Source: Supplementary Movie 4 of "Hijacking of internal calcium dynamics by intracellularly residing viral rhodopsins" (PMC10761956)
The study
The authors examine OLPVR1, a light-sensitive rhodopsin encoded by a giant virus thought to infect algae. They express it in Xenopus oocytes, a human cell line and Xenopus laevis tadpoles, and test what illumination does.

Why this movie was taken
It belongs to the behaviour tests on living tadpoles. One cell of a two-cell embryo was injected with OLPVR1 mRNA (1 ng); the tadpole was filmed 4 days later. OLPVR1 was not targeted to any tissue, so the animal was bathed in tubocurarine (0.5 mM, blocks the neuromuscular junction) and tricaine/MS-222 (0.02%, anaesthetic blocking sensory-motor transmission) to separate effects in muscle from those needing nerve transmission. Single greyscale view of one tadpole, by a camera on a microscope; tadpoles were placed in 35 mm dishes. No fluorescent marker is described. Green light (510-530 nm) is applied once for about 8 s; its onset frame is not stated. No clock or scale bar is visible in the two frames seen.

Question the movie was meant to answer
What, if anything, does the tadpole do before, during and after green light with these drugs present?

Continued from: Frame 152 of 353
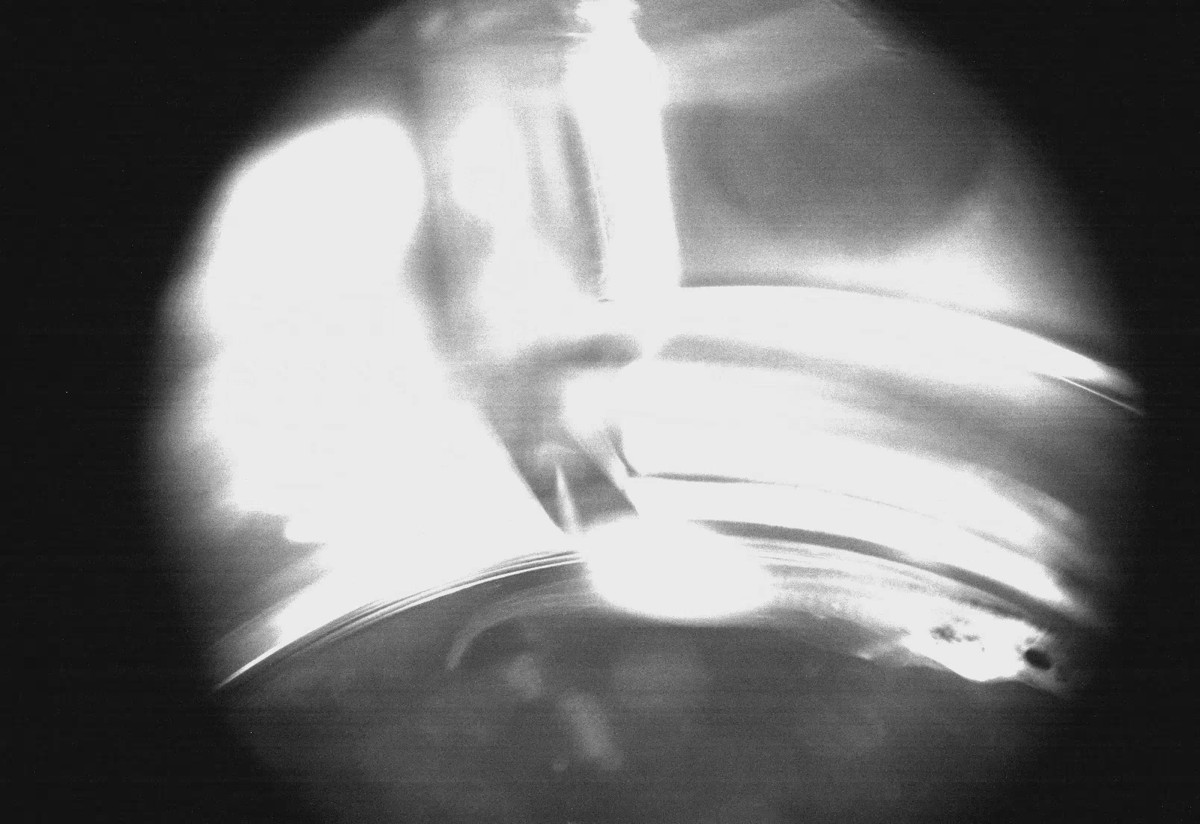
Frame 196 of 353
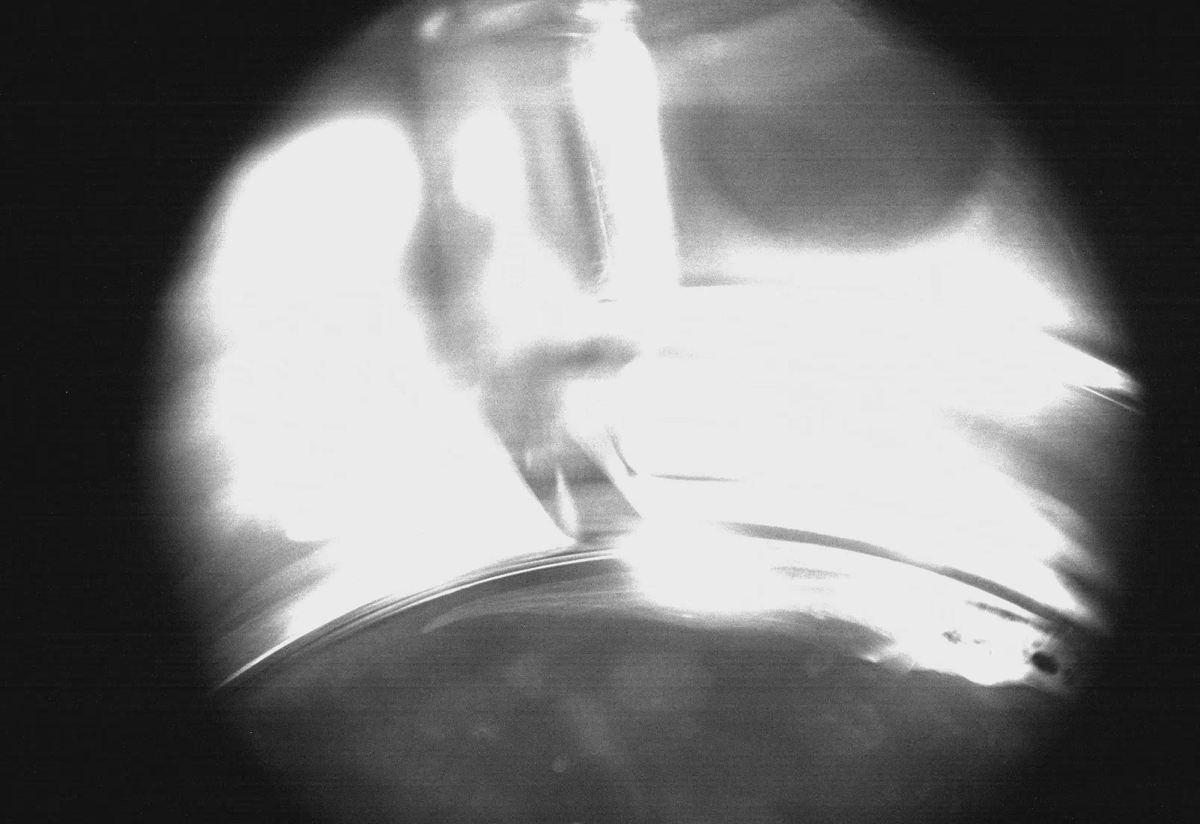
The tail muscle is now relaxing even though the light is still on. The hook starts to loosen soon after frame 152, opens mostly by frame 167 and is nearly straight by frame 174, so the first contraction was held for only about 30 frames after it formed. The tail then keeps that shape through frame 196, its tip still standing about half an eye's length off its resting line, so some shortening or passive stiffness may remain. Eye and belly barely move, and no opposite bend or swimming stroke follows, which fits fading force better than contraction of the other side.

Because head and trunk grow brighter while the tail opens, loss of light is an unlikely cause; the slight drop across the whole field after frame 189 is uniform and probably camera exposure. Probably the drive to the myofibrils declines: OLPVR1 signalling may desensitise, or calcium release may run down while SERCA pumps return calcium to the sarcoplasmic reticulum, letting cross-bridges detach and the elastic notochord straighten the tail. Nothing here separates these. A weakening response also argues somewhat against steadily accumulating heat as the cause.

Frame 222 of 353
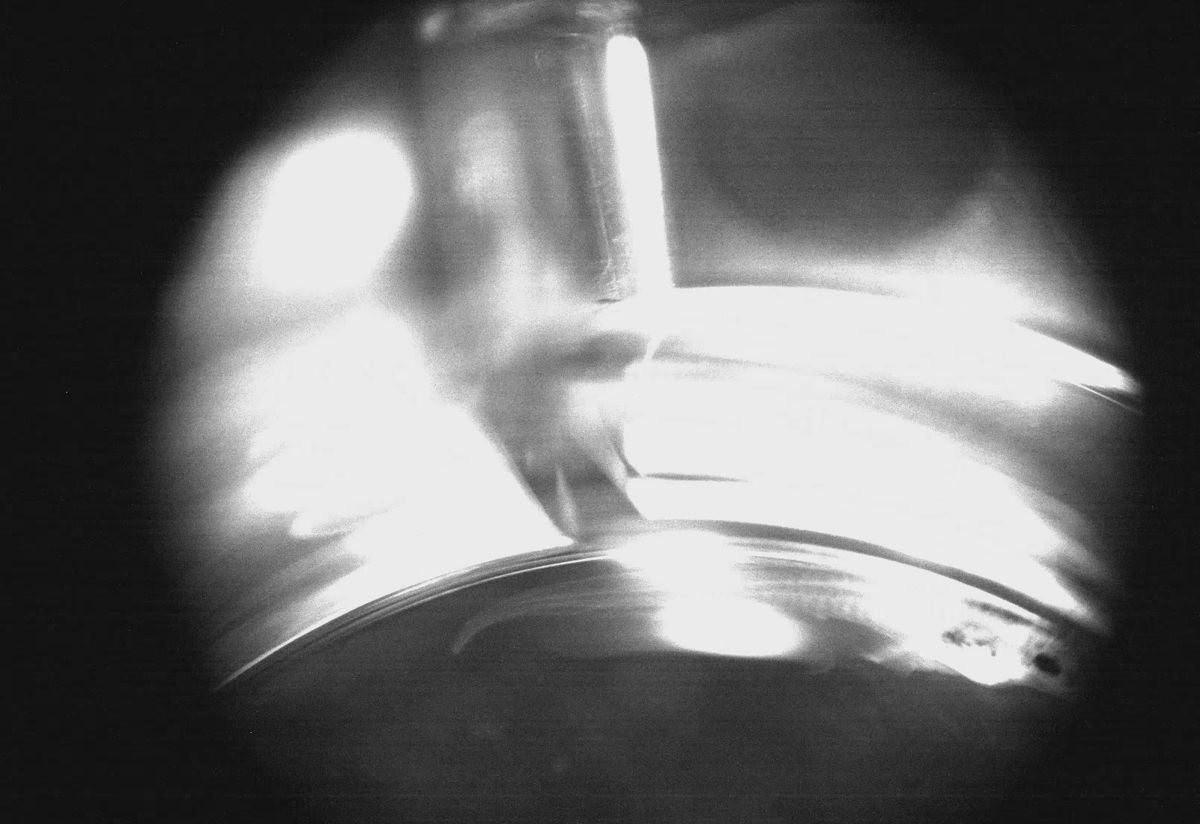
The tail muscle is shortening again, so the relaxation seen by frame 196 was not the end of the response. From about frame 200 to 209 the tail tip curls away from the dish wall, toward the same hindgut side as before, and by frame 222 it forms a distinct hook. The eye hardly advances, so the force is again local to the tail. The slow, one-sided curl without opposite strokes still looks unlike swimming; it also builds more slowly than the first, which took only about seven frames.

The picture darkens in this interval, but background and tissue dim by nearly the same fraction, and the background falls below its level before the light, so most of the dimming is the camera reducing its exposure. The animal therefore remains strongly lit while its tail bends, although the lamp's reflection moves to the belly side of the trunk near frame 220, so the lamp itself was shifted after the curl had begun. The renewed bend weakens the idea that OLPVR1 signalling had simply desensitised or calcium release had run down. More likely, calcium in the fibres rises, is partly pumped away and rises again, or different groups of fibres take turns; neither is resolved here.

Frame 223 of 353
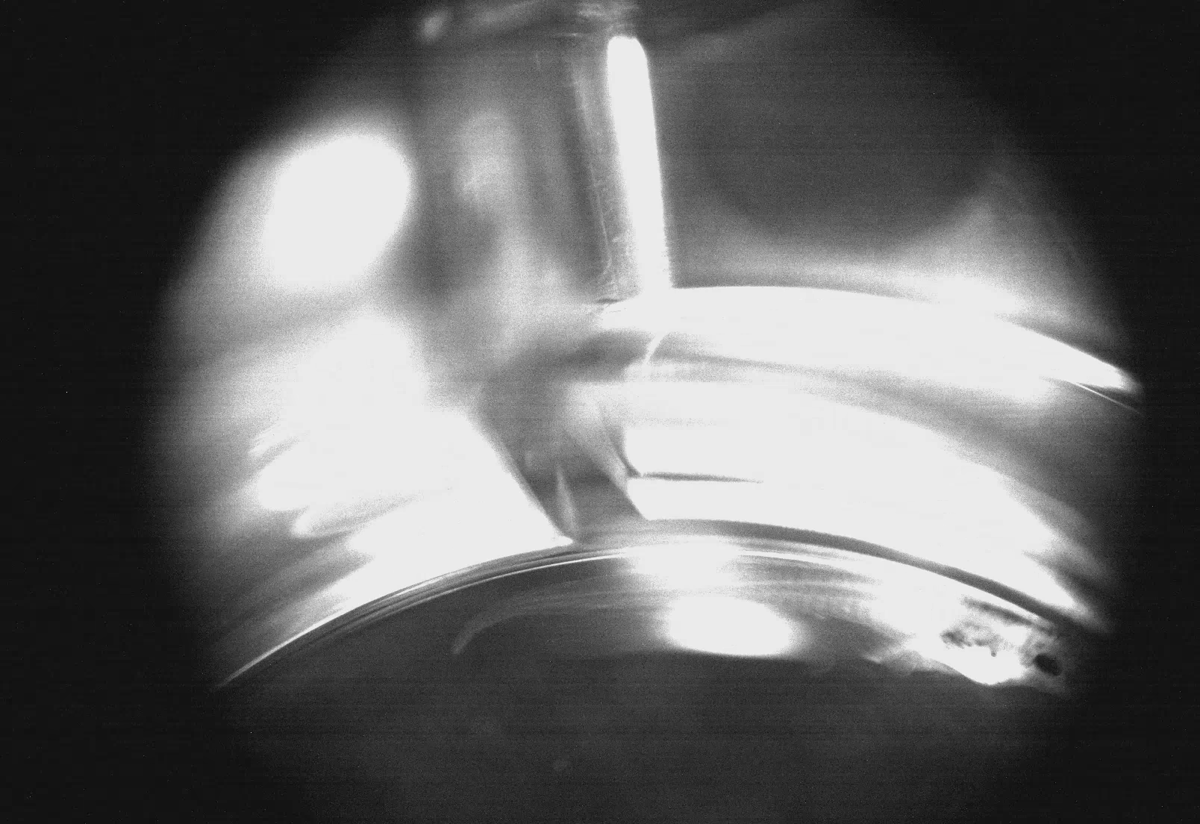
The tail muscle is holding its contraction, with no sign that its stimulus has changed. The rear of the tail keeps the same hook toward the hindgut side, with no further curling and no straightening, and the eye and belly stay where they were, so the fibres that shortened between frames 200 and 222 are still bearing force.

The whole picture darkens by 5 to 9 percent in this single frame, in the background as much as on the animal. That uniform step is what a cut in camera exposure would give, so it is not evidence that the green light is fading.

Steady force over one frame is expected in either case: calcium already around the myofibrils must be pumped back and cross-bridges must detach before the tail can straighten. Whether the contraction depends on continued light will show only when light on the tail really falls.

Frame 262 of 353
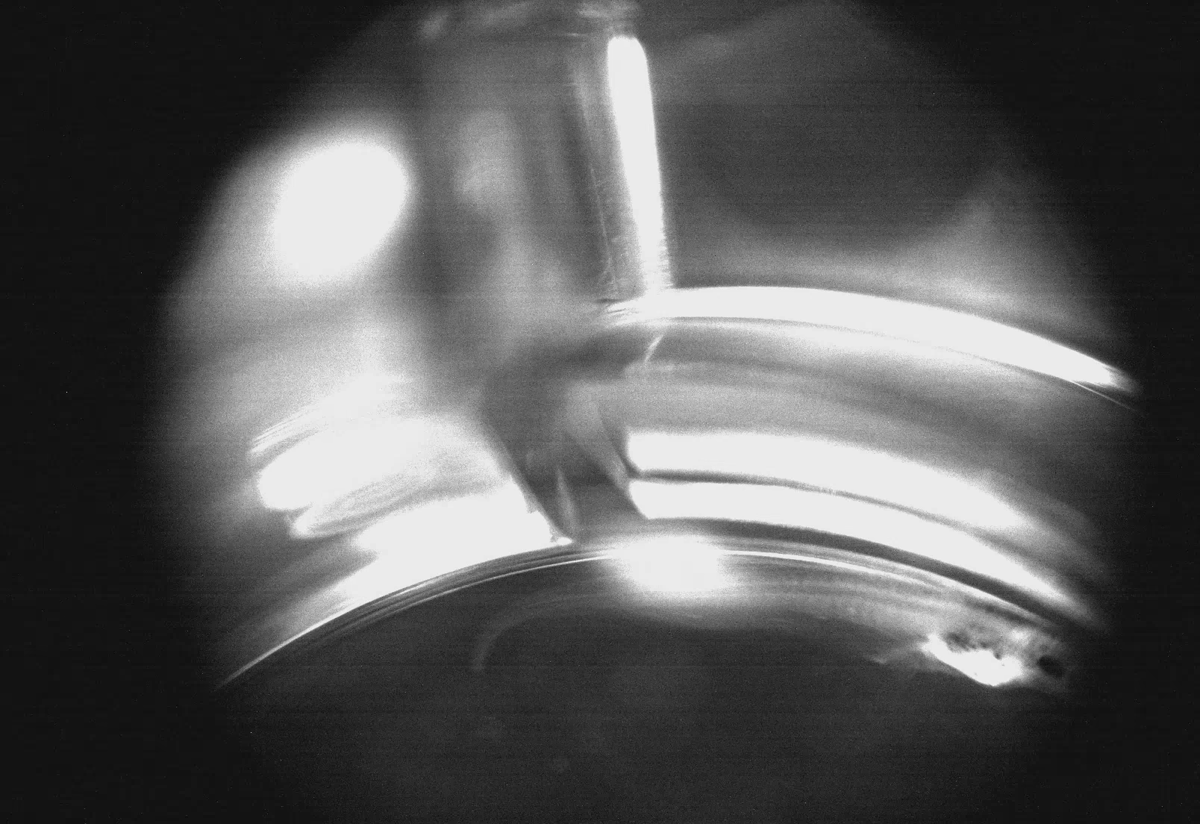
The tail muscle keeps its contraction and shortens further while the lamp over the animal is being moved. The hook toward the hindgut side tightens in a clear step between about frames 242 and 255, then is held to frame 262. The rear tail stands further from the dish wall, and the tip moves toward the head by several times more than the eye advances, so gliding cannot account for it. No opposite bend or stroke appears.

The lamp's reflection leaves the belly side of the trunk and returns to the wall beside the front of the tail, and the head is clearly dimmer by frame 262. Relative to the background, however, the rear tail keeps most of its added light. The held force is therefore no evidence of contraction outlasting its stimulus. Probably OLPVR1 stays active in the tail and calcium around the myofibrils stays high. A slow curl held this long resembles a contracture more than the brief twitches of nerve-driven swimming, consistent with a trigger inside muscle, though calcium is not seen here.

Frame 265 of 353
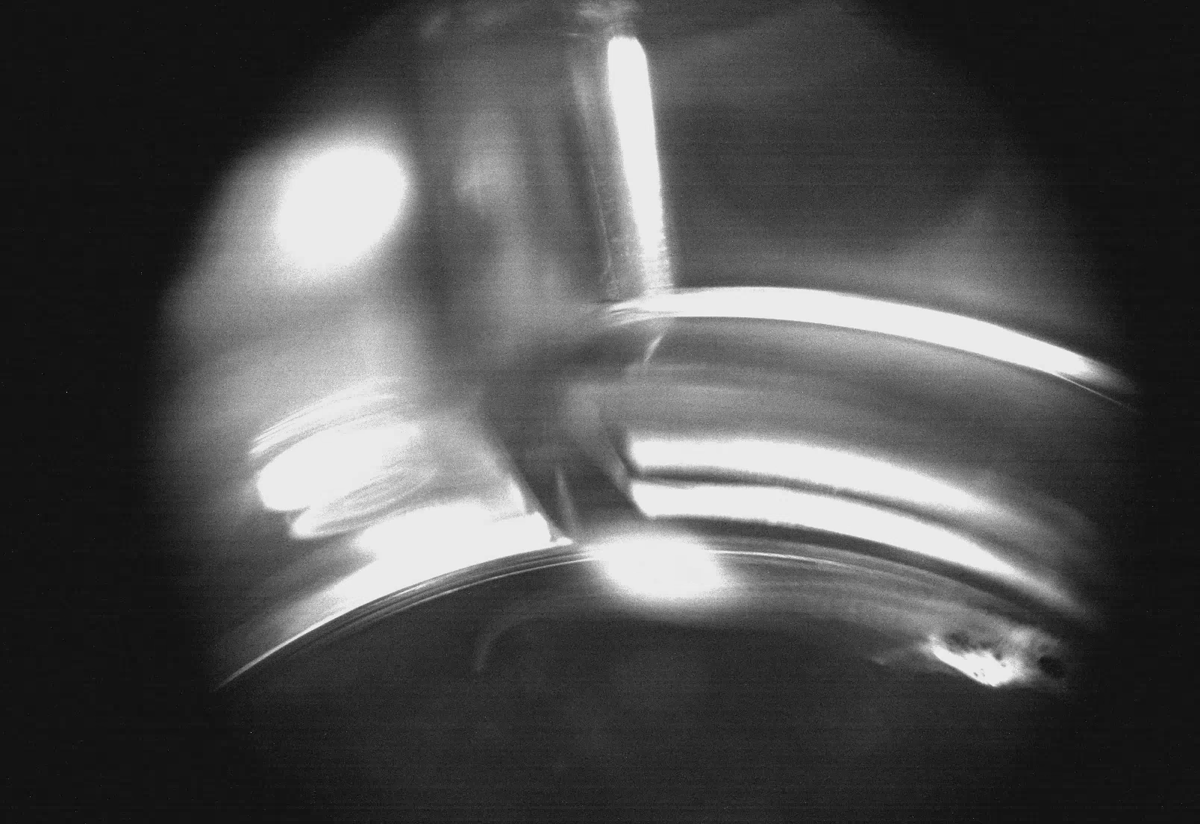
The tail muscle holds its contraction as the light on the animal falls further. The hook toward the hindgut side neither tightens nor opens, and the tip, eye and belly keep their positions, so the shortened fibres are still bearing force. The light loss continues frame by frame: head, belly and trunk all dim, while the saturated patch near the front of the tail shrinks only slightly and shifts a little toward the tail tip. The beam is probably being moved or withdrawn rather than simply switched off.

Three frames of a steady hook in falling light fit calcium that is still high around the myofibrils, or cross-bridges that are slow to detach. They cannot yet separate a contraction that outlasts OLPVR1 activation from one still driven by the remaining light on the tail. Relaxation after the light is fully gone remains the useful test.

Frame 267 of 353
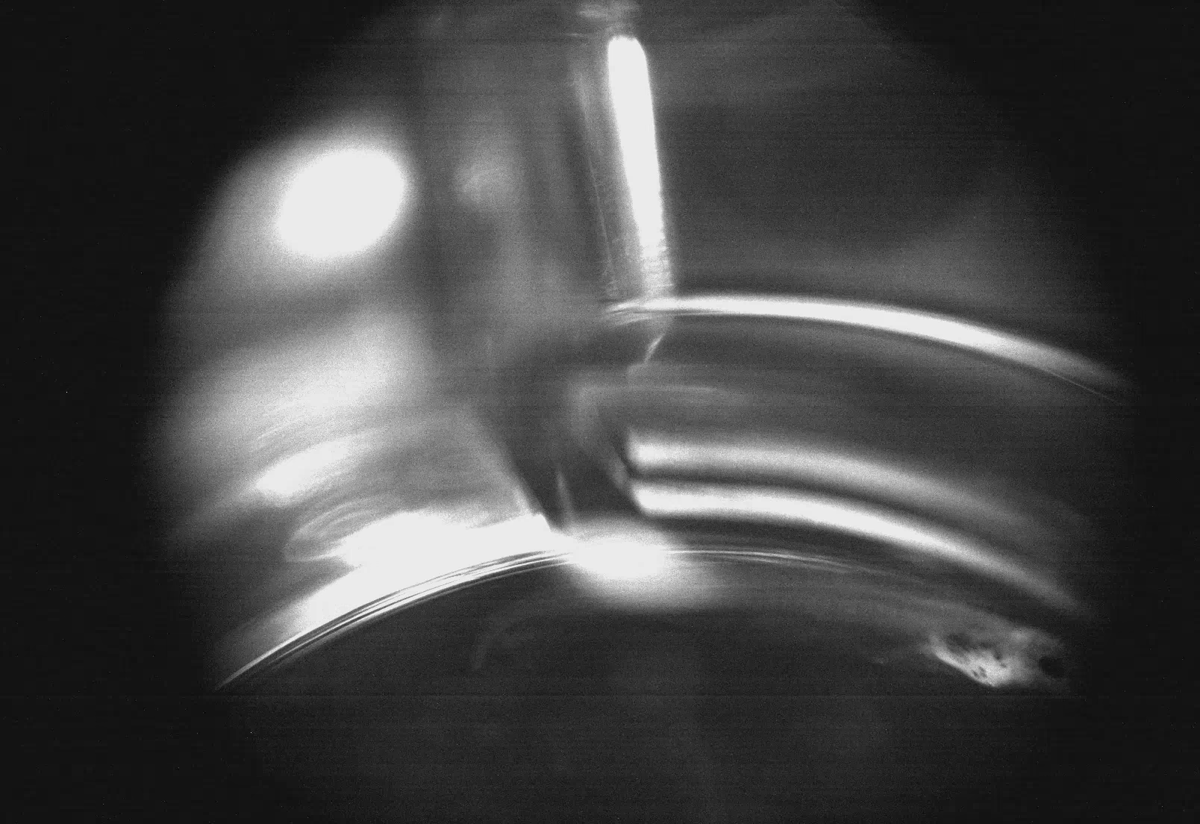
The tail muscle still holds its contraction, although the light on the animal now falls much faster. The hook toward the hindgut side is fainter but keeps its curve and tip position, and the eye and belly stay in place, so no straightening is visible.

The belly loses most of its glare and the trunk segments fade. The patch beside the front of the tail shrinks and moves further toward the tail tip, which supports a beam being withdrawn along the body. The tail may therefore be among the last tissues to lose stimulation.

Two frames are probably too few for relaxation. Even if OLPVR1 activation is ending, SERCA pumps must first clear calcium from around the myofibrils before cross-bridges detach and the elastic notochord can straighten the tail. The hold so far shows only that force does not drop in step with the light; whether it outlasts the stimulus remains open, because some light still reaches the tail.

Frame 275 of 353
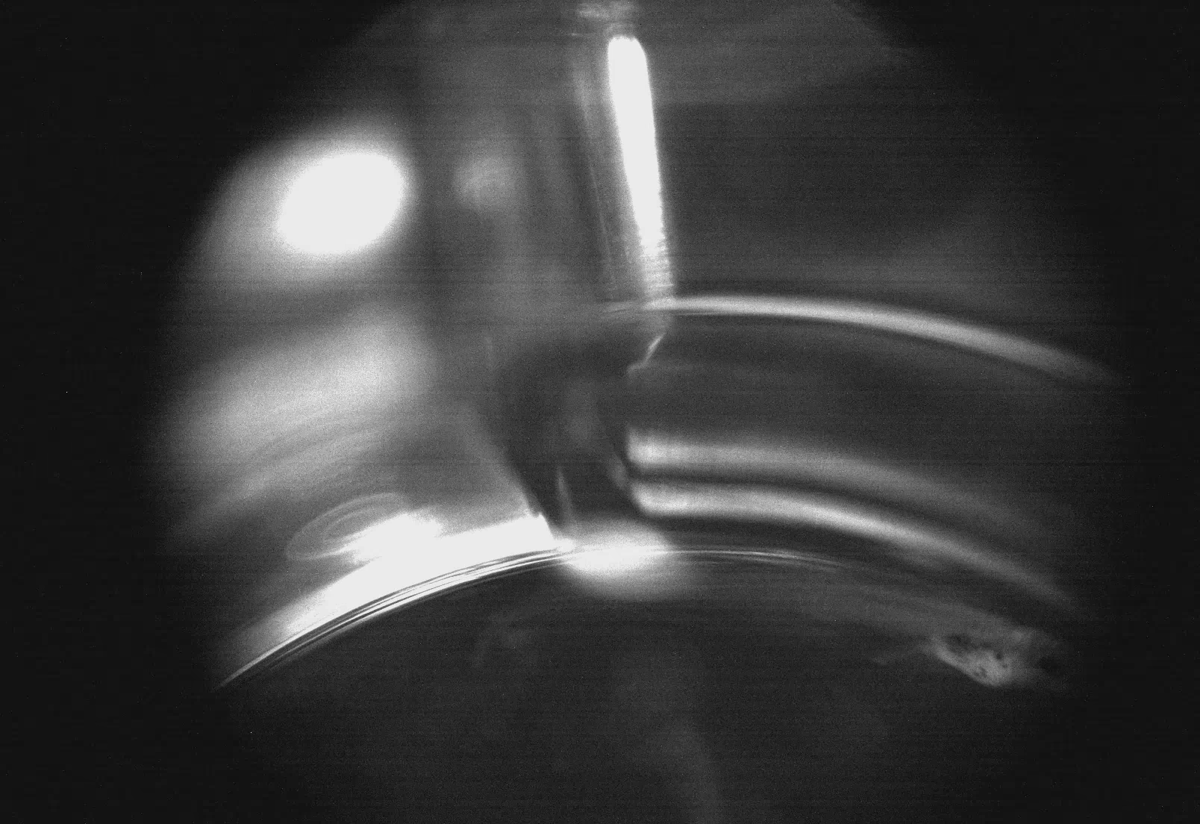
The tail muscle keeps most of its contraction as the light over the animal falls further, but it may be starting to give. The hook toward the hindgut side is harder to see, mainly because of dimming. Its tip lies about a fifth of an eye's length back toward the wall compared with frame 267, most of that appearing by frame 270. The shift is close to what can be resolved in this contrast, but it runs opposite to the glide, so the animal's own drift cannot explain it. No opposite bend or swimming stroke appears.

Light on the belly and trunk drops mainly by about frame 270 and then more slowly; the tail loses its light later and less steeply, and the lamp's reflection beside the front of the tail shrinks but persists. Probably calcium around the myofibrils is still raised, either because the remaining light is enough to keep OLPVR1 active or because signalling and SERCA clearance lag behind it. A contracture-like state with slowly detaching cross-bridges would look the same. Since some light still falls on the tail, persistence after light-off is not yet shown.

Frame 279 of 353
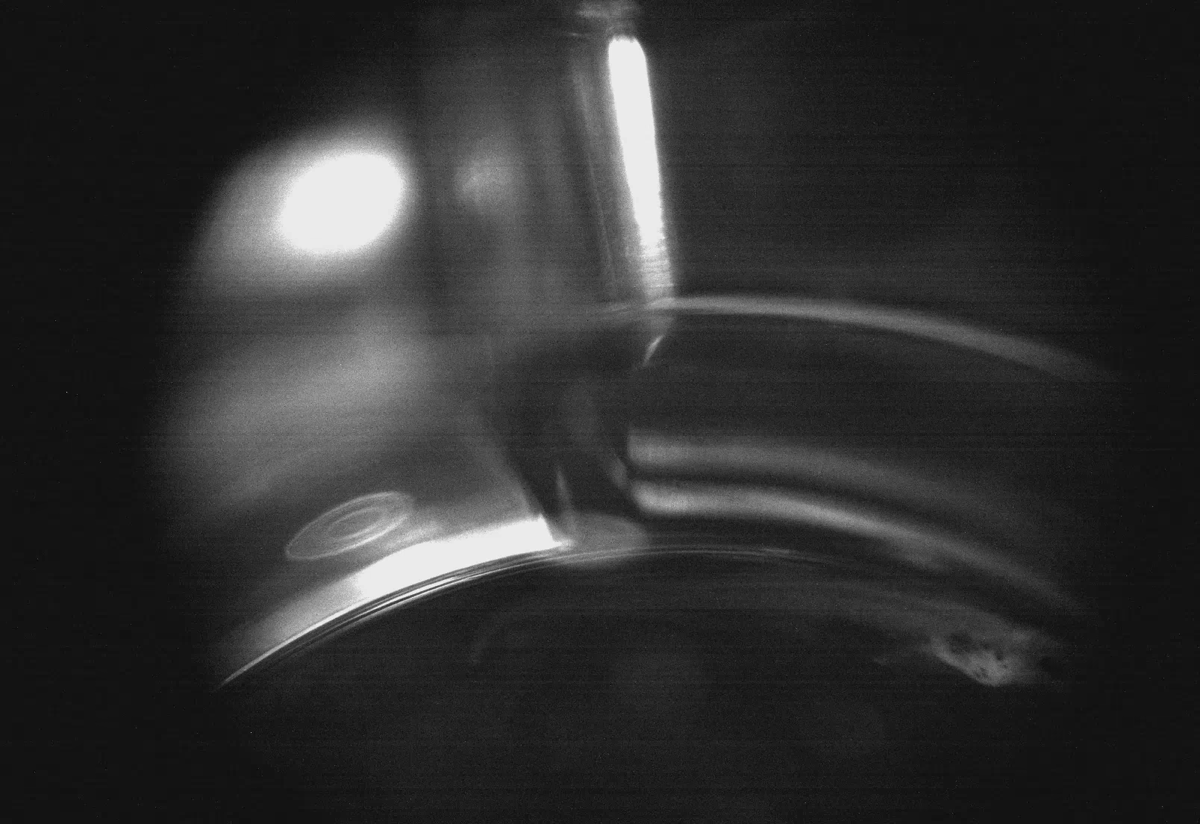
The tail muscle is still holding most of its contraction as the probable green stimulus nears its end. The hook toward the hindgut side keeps its form, now seen mainly as a faint outline, and its tip does not move measurably over these four frames. The eye does not advance, so the shortened fibres release little or nothing in this interval.

The bright patch beside the front of the tail loses its saturation by frame 277 and is only a faint glow by frame 279. Tail, trunk and background all darken together, so part of this is camera exposure, but the tail has by now lost most of its added light. Some remains, and complete light-off is unproven.

If the strong light is the stated 8 s pulse, filming ran at roughly 20 to 25 frames per second, and the first bend began within about a second of the light's rise. The last four frames would then cover only about 0.2 s, less than the earlier relaxation took (about frames 153 to 174, near 1 s). Persistence now probably reflects light still reaching the tail or calcium and cross-bridges not yet cleared, so a prolonged after-contraction remains to be tested.

